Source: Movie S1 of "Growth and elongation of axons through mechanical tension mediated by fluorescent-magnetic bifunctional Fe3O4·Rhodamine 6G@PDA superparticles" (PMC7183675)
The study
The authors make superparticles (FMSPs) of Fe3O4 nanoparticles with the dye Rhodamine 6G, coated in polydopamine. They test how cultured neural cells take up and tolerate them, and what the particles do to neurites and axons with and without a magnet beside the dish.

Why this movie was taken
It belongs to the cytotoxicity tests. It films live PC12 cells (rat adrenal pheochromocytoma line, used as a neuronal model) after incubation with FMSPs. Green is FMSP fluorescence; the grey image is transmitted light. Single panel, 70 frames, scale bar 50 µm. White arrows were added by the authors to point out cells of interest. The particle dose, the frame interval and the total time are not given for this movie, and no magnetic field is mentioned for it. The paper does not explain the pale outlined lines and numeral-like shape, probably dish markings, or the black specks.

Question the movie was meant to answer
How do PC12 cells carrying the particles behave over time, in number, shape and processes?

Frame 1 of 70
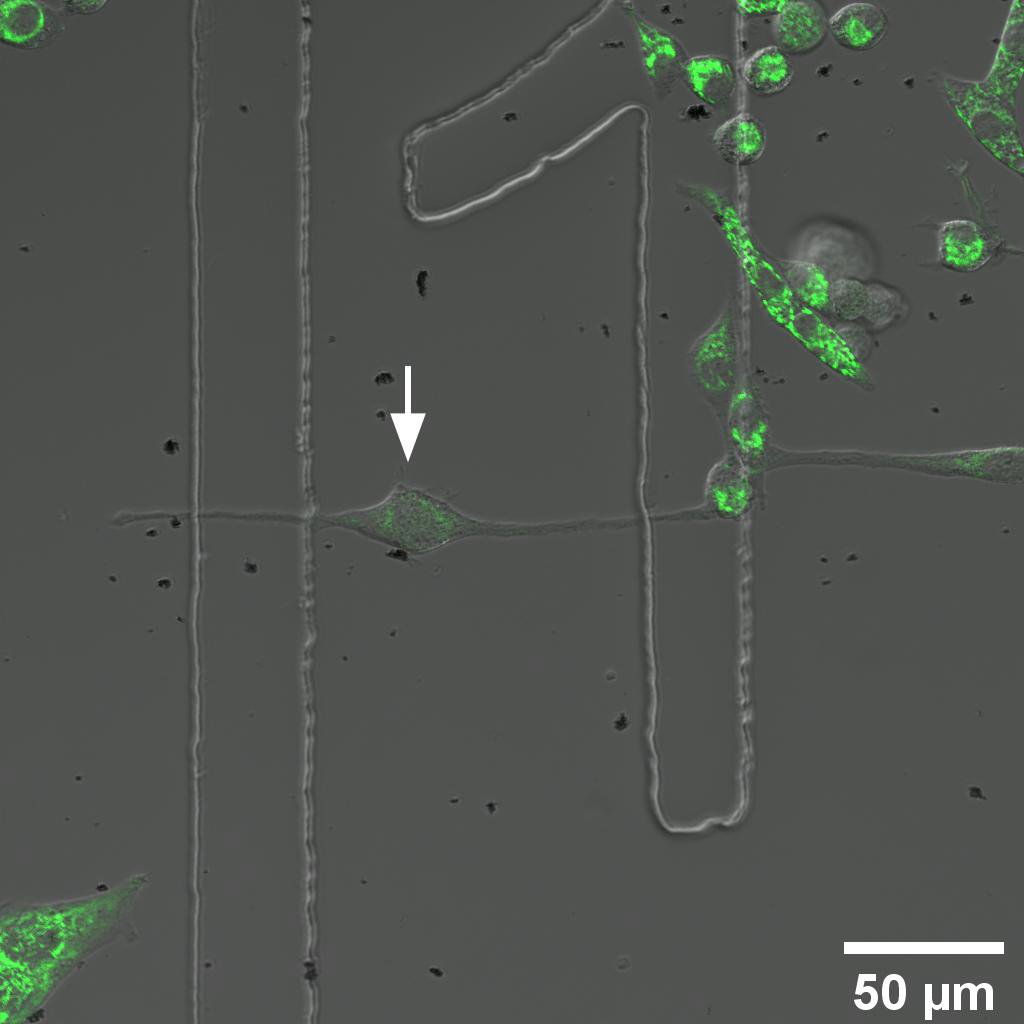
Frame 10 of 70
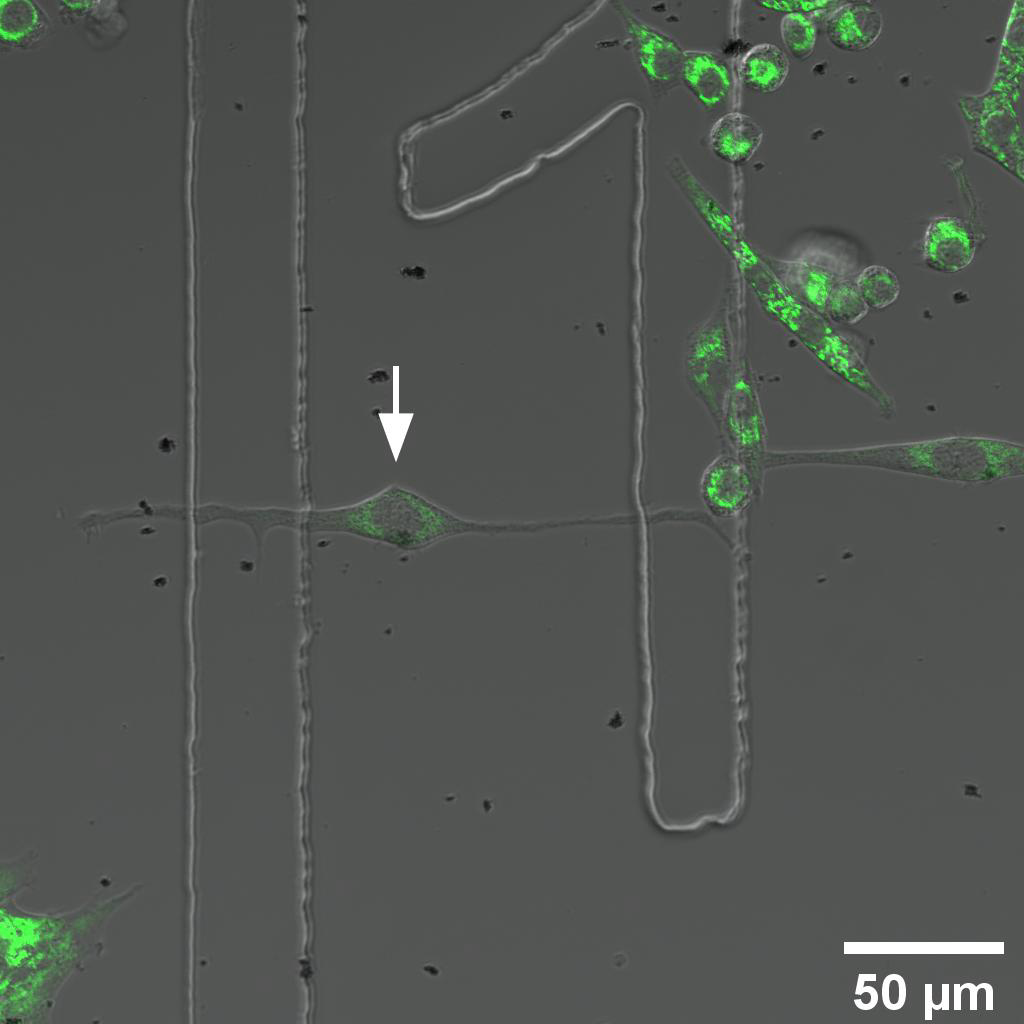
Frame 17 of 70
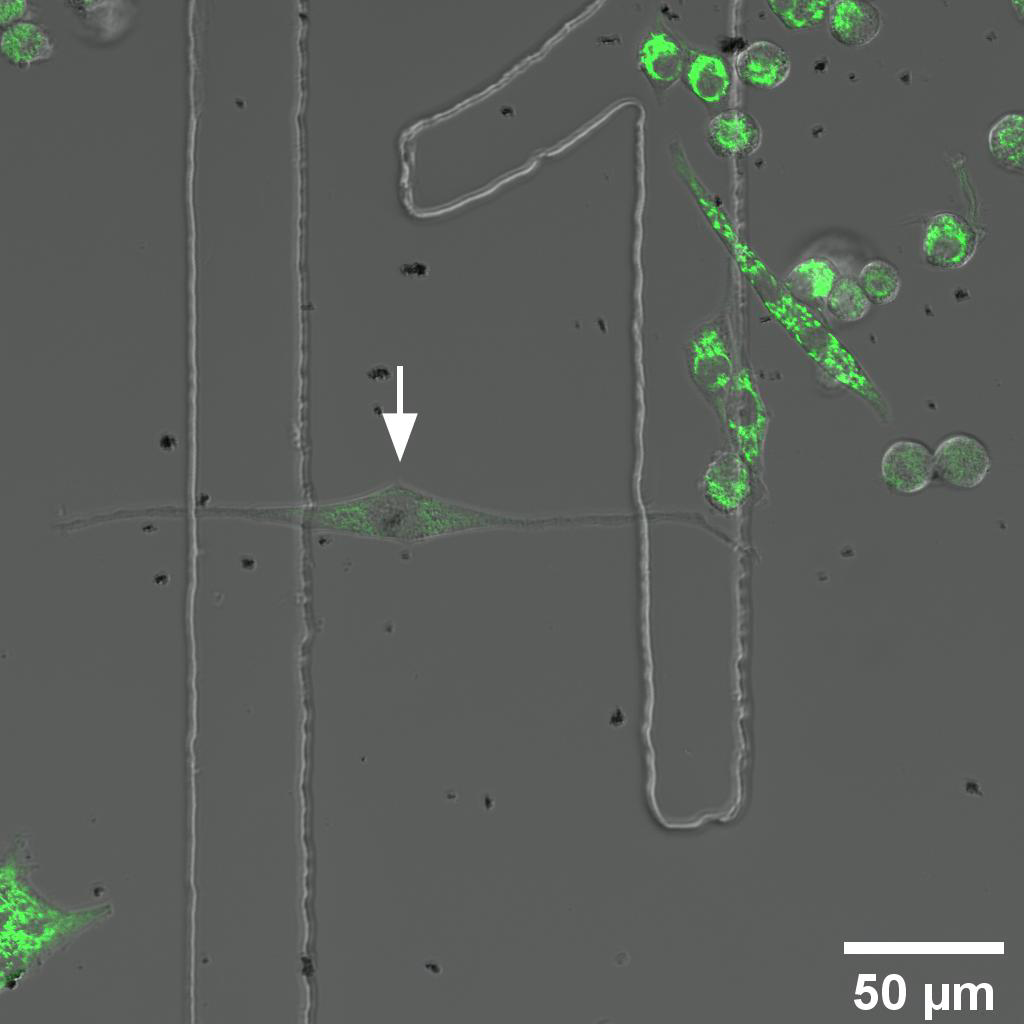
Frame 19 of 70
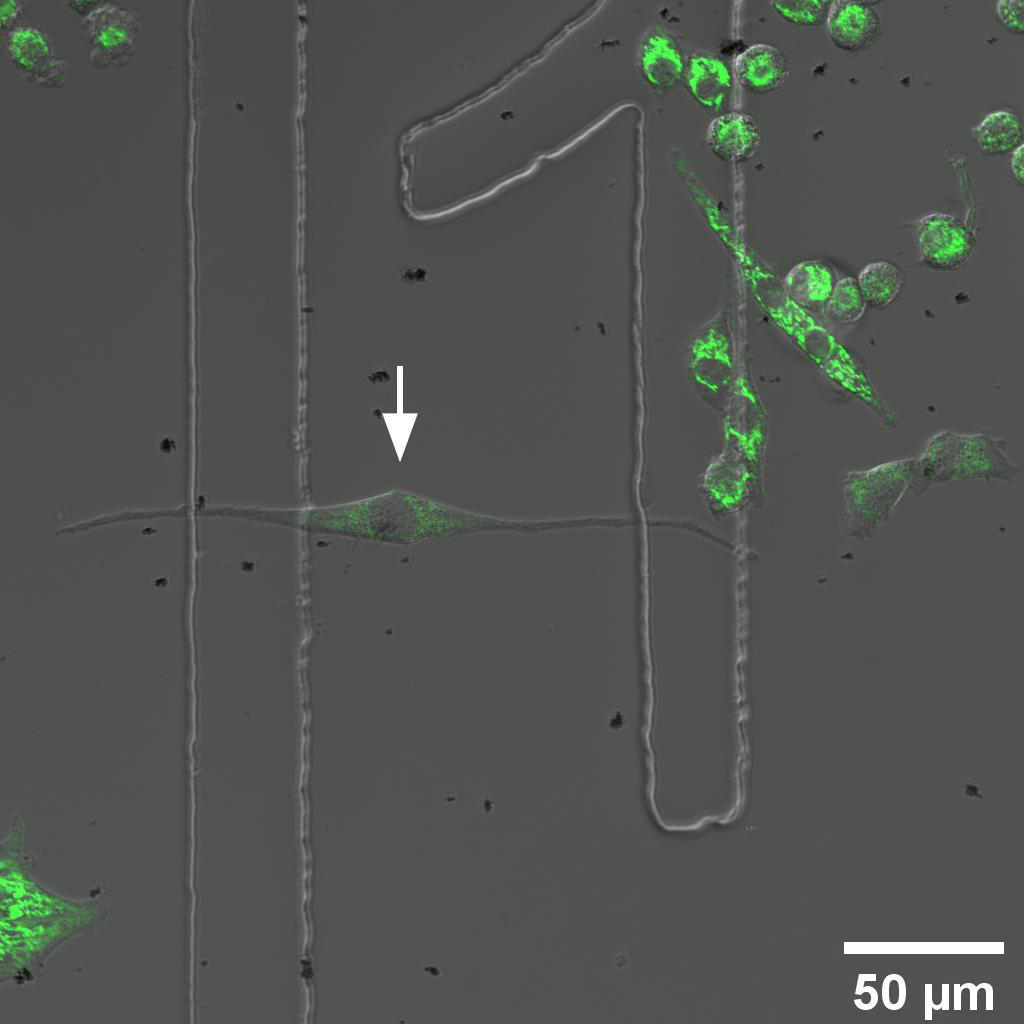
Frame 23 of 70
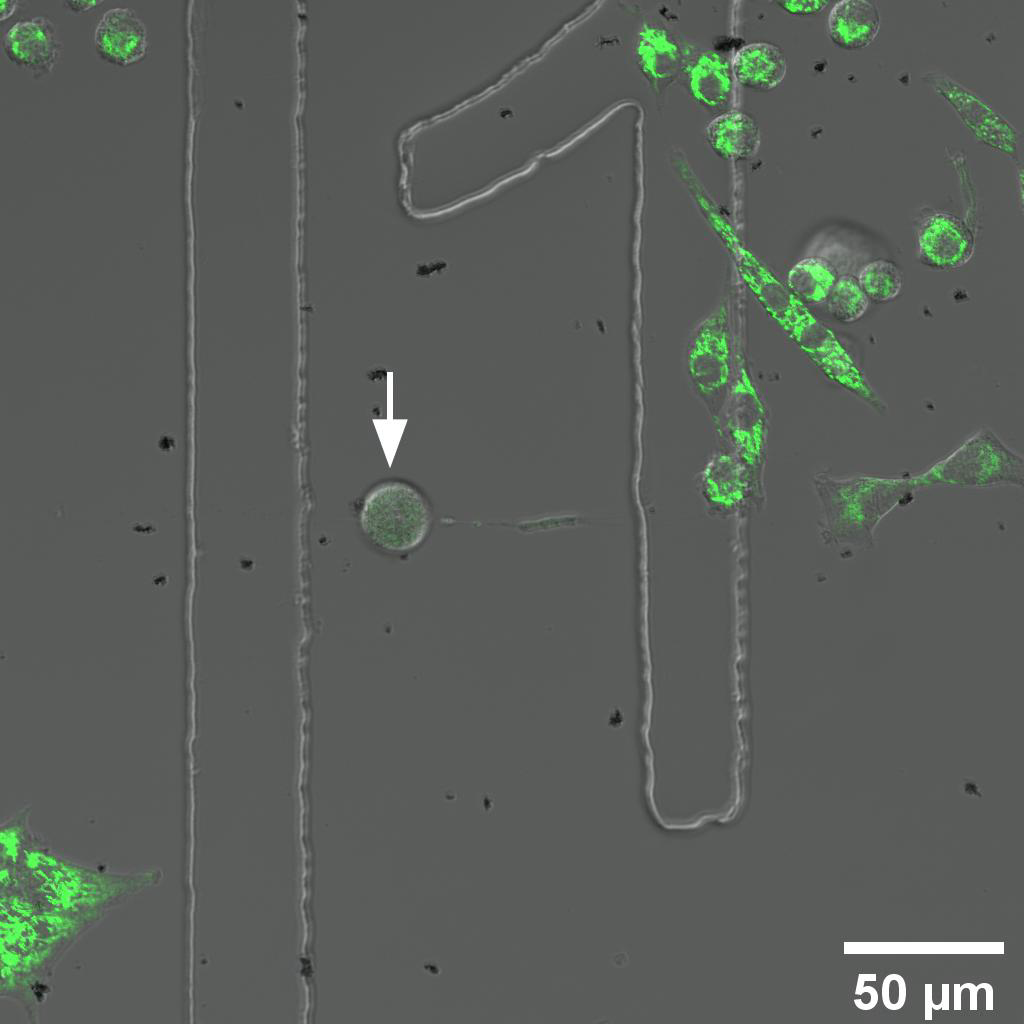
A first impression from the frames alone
Dark particle-like aggregates do not fluoresce, and fluorescent cytoplasm contains no matching dark particles. Seen: the black specks on the dish and on cell surfaces show no evident FMSP signal, while the brightest cytoplasm, often thread-like, shows few visible dark bodies. Known: Fe3O4 and polydopamine absorb light and can quench dyes, and free Rhodamine 6G is a lipophilic cation that can accumulate in mitochondria. Inference: if the specks are FMSP aggregates, much of the cellular signal may be dye released from particles rather than particle load. This would undermine every brightness-based claim about load and tolerance. Single particles below optical resolution could still fluoresce inside cells, and the specks may be unrelated debris.

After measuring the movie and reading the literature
Green "particle" glow may be leaked dye
The black clumps in the dish do not glow, and the green inside the cells comes with no overall darkening, so some of the signal taken as magnetic particles could be dye that came off them, but no test in this paper decides it.

No test that could prove dye release exists in this movie: there is no supernatant or free-dye control, no mitochondrial marker and no iron map. What follows is an observation plus circumstantial support.

Seen: one field of PC12 cells carries 45-63 dark specks per frame. Across 24 frames, 0 of 766 off-cell detections (the same specks counted repeatedly) held a pixel above 10 units of green excess, while 28-51 small green puncta per frame were detectable. Large clumps touching cells average 2-5, though some edge pixels reach 67. Bright cytoplasm is not darker on average than background (relative grey 0.996-1.05 in the three brightest bins), but its dark pixels rise to 3-5%. DIC relief may explain that; small dark bodies are not ruled out. Green forms rings and threads, yet only 10-16% of bright elements have aspect above 3.

Other movies agree only in part. None of five has jet-black specks. In particle-treated movies 30 of 604 relief specks were green; in the particle-free movie 0 of 43. Non-green specks therefore also occur without particles, and the identity of the black ones is unproved.

The paper gives the better clues. Its figures were opened alongside the first measurements, so this was not a blind comparison. In Fig. 2e,f the magnet-collected pellet is black under UV and the cleared liquid stays pink and faintly glowing; absorption or exposure could contribute. In Fig. 5d green follows a MitoTracker network, and in Fig. 5a an almost identical network is labelled Golgi, hinting at bleed-through. The dye was mixed in, with no covalent link described. Against this, electron microscopy and iron measurement show real particle uptake, and endocytosis inhibitors cut fluorescence by 38-50%, cold by 92%. Particles might enter and then release dye, or they might glow when dispersed.

I put dye-dominated signal at about 60% and fluorescent dispersed particles at about 30%. If the first is right, brightness does not measure particle load. The ICP iron value and the viability assay do not use fluorescence and are unaffected.

The effect itself is known: rhodamine 123 leaving PLGA particles stains mitochondria (PMC8399891), and labile rhodamine misleads uptake studies (PMC3188558). Neither the text read nor the correction raises it; supplementary images could not be viewed. This is at most a new case of a known kind.

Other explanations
1) Dispersed 50-nm particles fluoresce inside cells and dense clumps are quenched: about 30%. For: the whole suspension is bright yellow-green (free dye in it would also do this), TEM, iron, inhibitors, short bright elements. Against: Fig. 5d network rather than vesicles. Not excluded.
2) The black specks are unrelated debris: about 35% as to their identity, compatible with either reading of the green. For: 43 non-green speck detections in the particle-free Movie S8. Against: the Movie S1 specks are truly dark (0.39 of background), as is the pellet in Fig. 2e.
3) Specks lie outside the confocal slice: possible for some; not tested.
4) Weak speck green is hidden by absorption, clipping or chroma compression: cannot be excluded.
5) Autofluorescence: unlikely; unlabelled cells are near 100 against about 10,000 by FACS.

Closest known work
Nearest: PMC8399891 (opened, passages read). PLGA particles carrying loose rhodamine 123 and bound Cy5.5; rhodamine 123 leaves fast and stains mitochondria, checked with MitoTracker. Same: loosely held rhodamine and a mitochondrial pattern. Different: polymer, dye and cell, and a two-label proof that is absent here. What is left as new is only the suspicion that it applies to these FMSPs.
PMC3188558 (opened, passages): cells strip labile rhodamine; bound dye sits in vesicles, free dye spreads. Different particle.
PMC4281367 (opened, passages): R6G and R6G-gold give similar early signal in endothelial cells, with uptake of R6G-gold put down mainly to endocytosis, which cuts both ways.
PMC7409196 (opened, abstract passage): rhodamine B esters build up in mitochondria.
PMC8127319, the correction (opened): no dye-release issue.
PMC11936020, PMC7153379: abstracts only; label separation, including iron oxide in mice.

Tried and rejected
All specks near cells as a test of on-cell particles: rejected, DIC granule edges are picked up. Rise in total green as uptake or leakage kinetics: rejected, confounded. All specks taken as FMSPs: rejected, the particle-free Movie S8 has similar relief specks. Thread-like shape as proof of mitochondria: rejected, only 10-16% of elements exceed aspect 3. Not done: numerical colocalisation of Fig. 5 (figures only viewable), tracking of individual specks.

